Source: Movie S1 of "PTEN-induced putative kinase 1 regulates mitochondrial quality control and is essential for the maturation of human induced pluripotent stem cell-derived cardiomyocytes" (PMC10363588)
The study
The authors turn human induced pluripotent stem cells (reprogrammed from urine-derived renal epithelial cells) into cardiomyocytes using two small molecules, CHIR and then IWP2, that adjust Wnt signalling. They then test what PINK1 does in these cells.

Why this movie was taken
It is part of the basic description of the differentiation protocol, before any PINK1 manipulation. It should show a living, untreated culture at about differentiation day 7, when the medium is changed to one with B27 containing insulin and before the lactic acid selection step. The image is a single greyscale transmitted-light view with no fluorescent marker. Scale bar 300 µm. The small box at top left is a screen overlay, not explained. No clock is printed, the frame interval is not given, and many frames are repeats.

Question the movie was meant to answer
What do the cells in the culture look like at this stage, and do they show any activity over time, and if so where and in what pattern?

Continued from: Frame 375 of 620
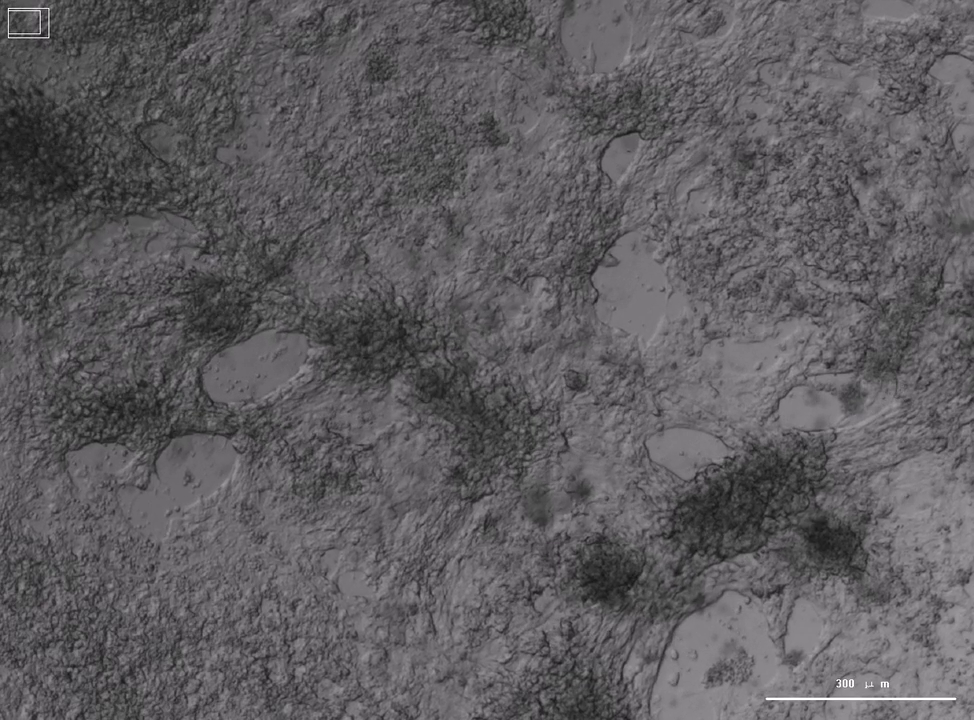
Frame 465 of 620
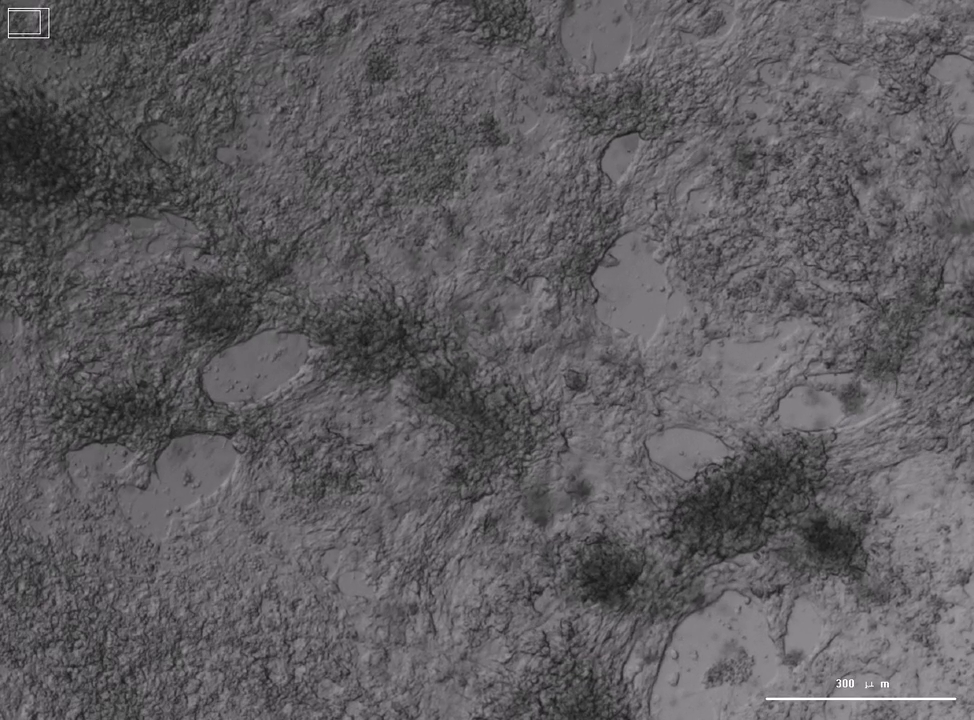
The cardiomyocyte network is unchanged in layout. Mounds, gaps and cell bridges lie almost exactly where they did at frame 375, because this frame falls at the same stage of late relaxation, and the two beats between them have caused no visible tearing, spreading or loss of contractile tissue.

Those beats start in the upper patch near frames 393 and 437. The compact cluster is drawn about 10 µm or more toward the largest central gap as patch and band shorten, while tissue below it becomes streaked and the central mound's lower arm is stretched and pale. The cluster then drops back as the arm thickens and darkens, and the lower gap's edge swings about 12 µm toward the middle. The border mound is drawn several micrometres after the arm, and the whole network eases slowly.

The arm passes from longer than rest to shorter than rest, which points to its own cardiomyocytes contracting after those in the band, although focus changes may exaggerate the contrast. Delayed gap-junction conduction is a plausible link and activation by stretch a less likely one; only calcium or voltage imaging could separate them.

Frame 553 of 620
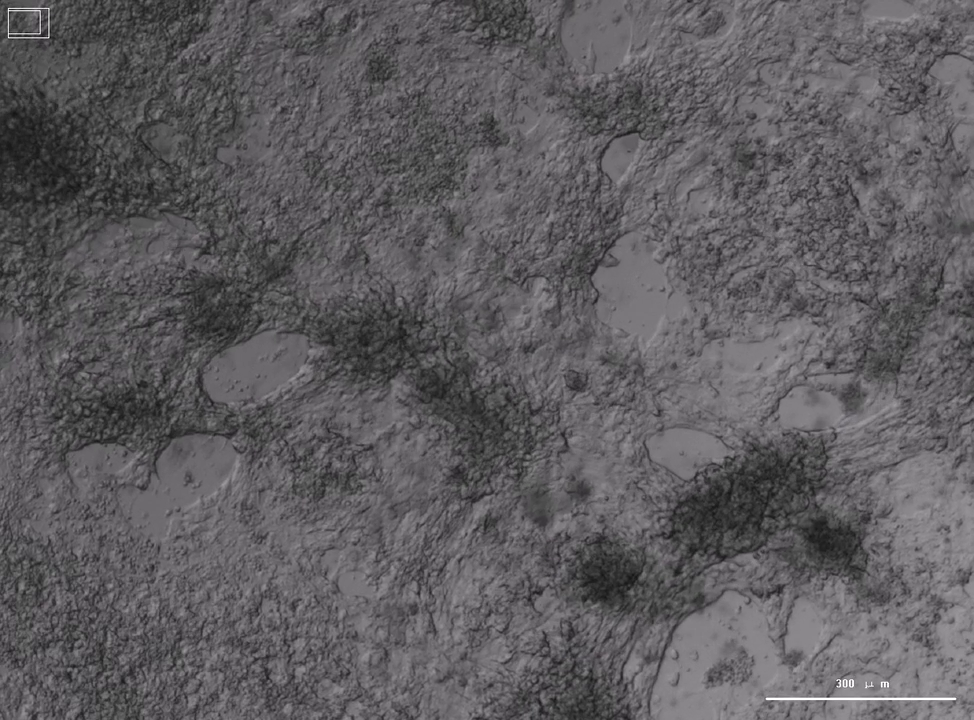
The cardiomyocyte network is again in late relaxation on the same layout. Mounds, gap margins and bridges match frame 465, with no visible gain or loss of contractile territory; the central mound's lower arm and the large lower mound are still slightly compact.

Two beats in this interval keep the earlier order. Each begins in the upper patch, near frames 483 and 525, just after the patch is tugged toward the field edge. The band shortens and draws the compact cluster up by roughly 10 µm while the arm is thin and pale. The arm then thickens and darkens, the cluster drops back, and the lower gap's edge and the small slit swing about 10 µm toward the arm. The border mound follows some frames later, and easing is slower than the pull.

Repetition of this order suggests a stable activation route, probably one early-firing group at or beyond the field edge exciting the rest through gap junctions, rather than a starting site that wanders between beats. The silent far lower sheet fits an unselected culture in which cardiomyocytes are patchy, though it could contain weakly coupled or immature cells. With no known frame interval, this stability may span only a short time.

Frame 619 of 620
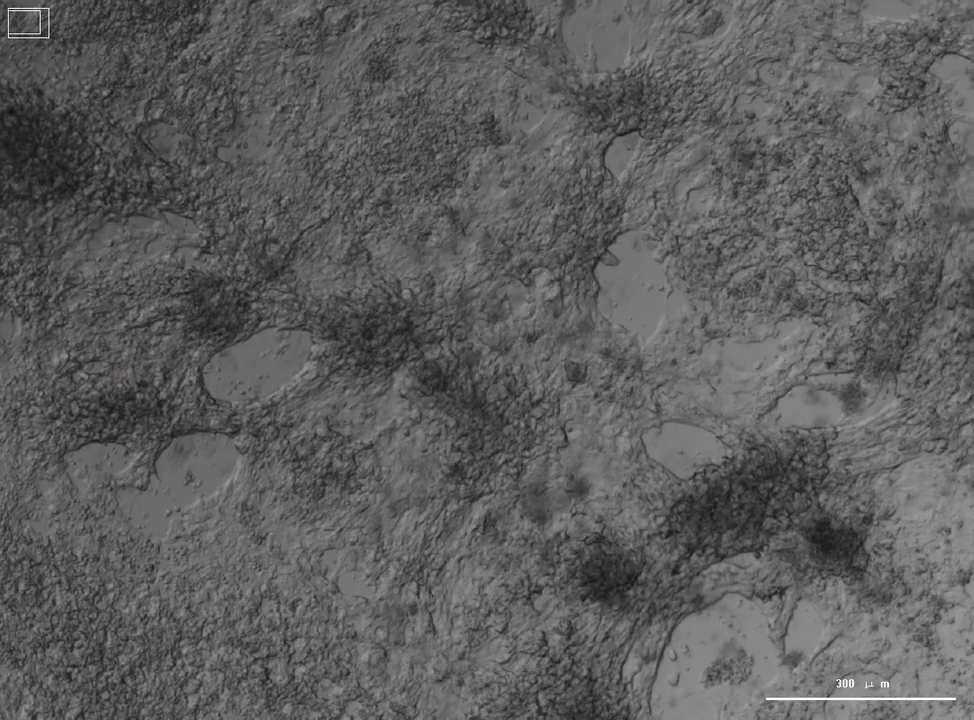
The cardiomyocyte network completes one beat here and begins another, so the movie ends with the tissue actively loaded. The upper patch is tugged about 5 µm toward the field edge at frame 567, then darkens and loses about 8% of its area at frame 573. The band shortens with it, lifting the compact cluster and thinning the central mound's lower arm. The arm compacts by frame 581, the mounds beyond the oval gap by frame 587, and the large lower mound later still. By frame 609 nearly everything has relaxed.

The patch shortens again at frame 615. In the last frame the band is about 7% compacted, the cluster has been drawn roughly 10 µm toward it, and the arm is stretched, pale and not yet contracting. The oval gap's near end and the lower gap's edge are both being pulled toward the middle. The two onsets are about 42 movie frames apart.

Cardiomyocytes in the patch therefore lead those in the band and arm, and gap junctions probably carry the excitation onward; the preliminary tug suggests that the first cells lie nearer or beyond the field edge. The far lower sheet stays still. Beating is repeated, regional and ordered, with an unknown real rate.

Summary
This day-7 culture works as a patchy heart-muscle network in which each beat is a travelling contraction. Tissue at the field edge tugs the dense upper patch, which then shortens (frames 29–33). The band beside the largest gap follows (39), then the central mound's lower arm and the tissue above the large lower mound (45). Last come the two mounds beyond the oval gap, the patch at the lower border and the large lower mound (49–63). Local area falls by about 3–8%, and gap margins move up to about 15 µm. Relaxation is slower and takes over half the cycle.

The upper patch begins 14 contractions, at frames 33 to 615, about 44.7 frames apart on average. In the kymograph, the rim of the wide gap jumps toward the large lower mound 13 times, from frame 45 to 577. Probably each action potential raises calcium, drives sarcomere shortening and spreads through gap junctions. Layout stays the same throughout.

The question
The movie largely answers this. The cells form an uneven, mostly continuous sheet with dense multilayered mounds, connecting strands and smooth-edged gaps (frame 1). They are active: regular, repeated shortening and recoil make spontaneous cardiomyocyte beating the best explanation. Activity is regional, following the mounds and the bands joining them. The far lower sheet and the sheet on the far side of the largest gap move less than about 0.5 µm, and tissue between the band and the border mound is only stretched. The pattern is a fixed sequence, not a simultaneous twitch. The movie cannot give the real beat rate or identify cardiomyocytes by marker.

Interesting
The beat interval is nearly constant (mostly 42–48 frames, sampled only every 4–6 frames) despite the patchy tissue. One pacemaker group, at or beyond the field edge, could be entraining the rest. A simple loop is unlikely, because images at the same stage of the beat slowly become less alike. I am confident of the regularity and moderately of its cause. A wider field with calcium imaging, with ivabradine to slow pacemaker current, would test this.

The wave is strikingly slow. It takes about 15 frames, a third of a cycle, to cross roughly 1.2 mm of tissue. Stem cell-derived cardiomyocytes have been reported to conduct at about 5 cm/s (PMC9031673), which would take about 25 ms; even at 120 beats per minute, this wave would travel below 1 cm/s. Delays at thin bridges, winding paths through non-cardiac cells or activation by stretch could explain it. In rat cultures, many non-conducting cells slow conduction, and cardiomyocytes form branching paths through them (PMC6438583). I am sure of the order, less of the mechanism. Voltage mapping with blebbistatin to stop motion would show whether the delay is electrical; a gap-junction blocker would test the coupling.

The large lower mound is stretched first, shortens last and relaxes last. Late activation or sluggish mechanics of thick tissue could explain this. The delay is clear; the cause is a guess. Simultaneous calcium and motion recording, with and without partial SERCA inhibition, would show whether its slow course follows calcium or the tissue.

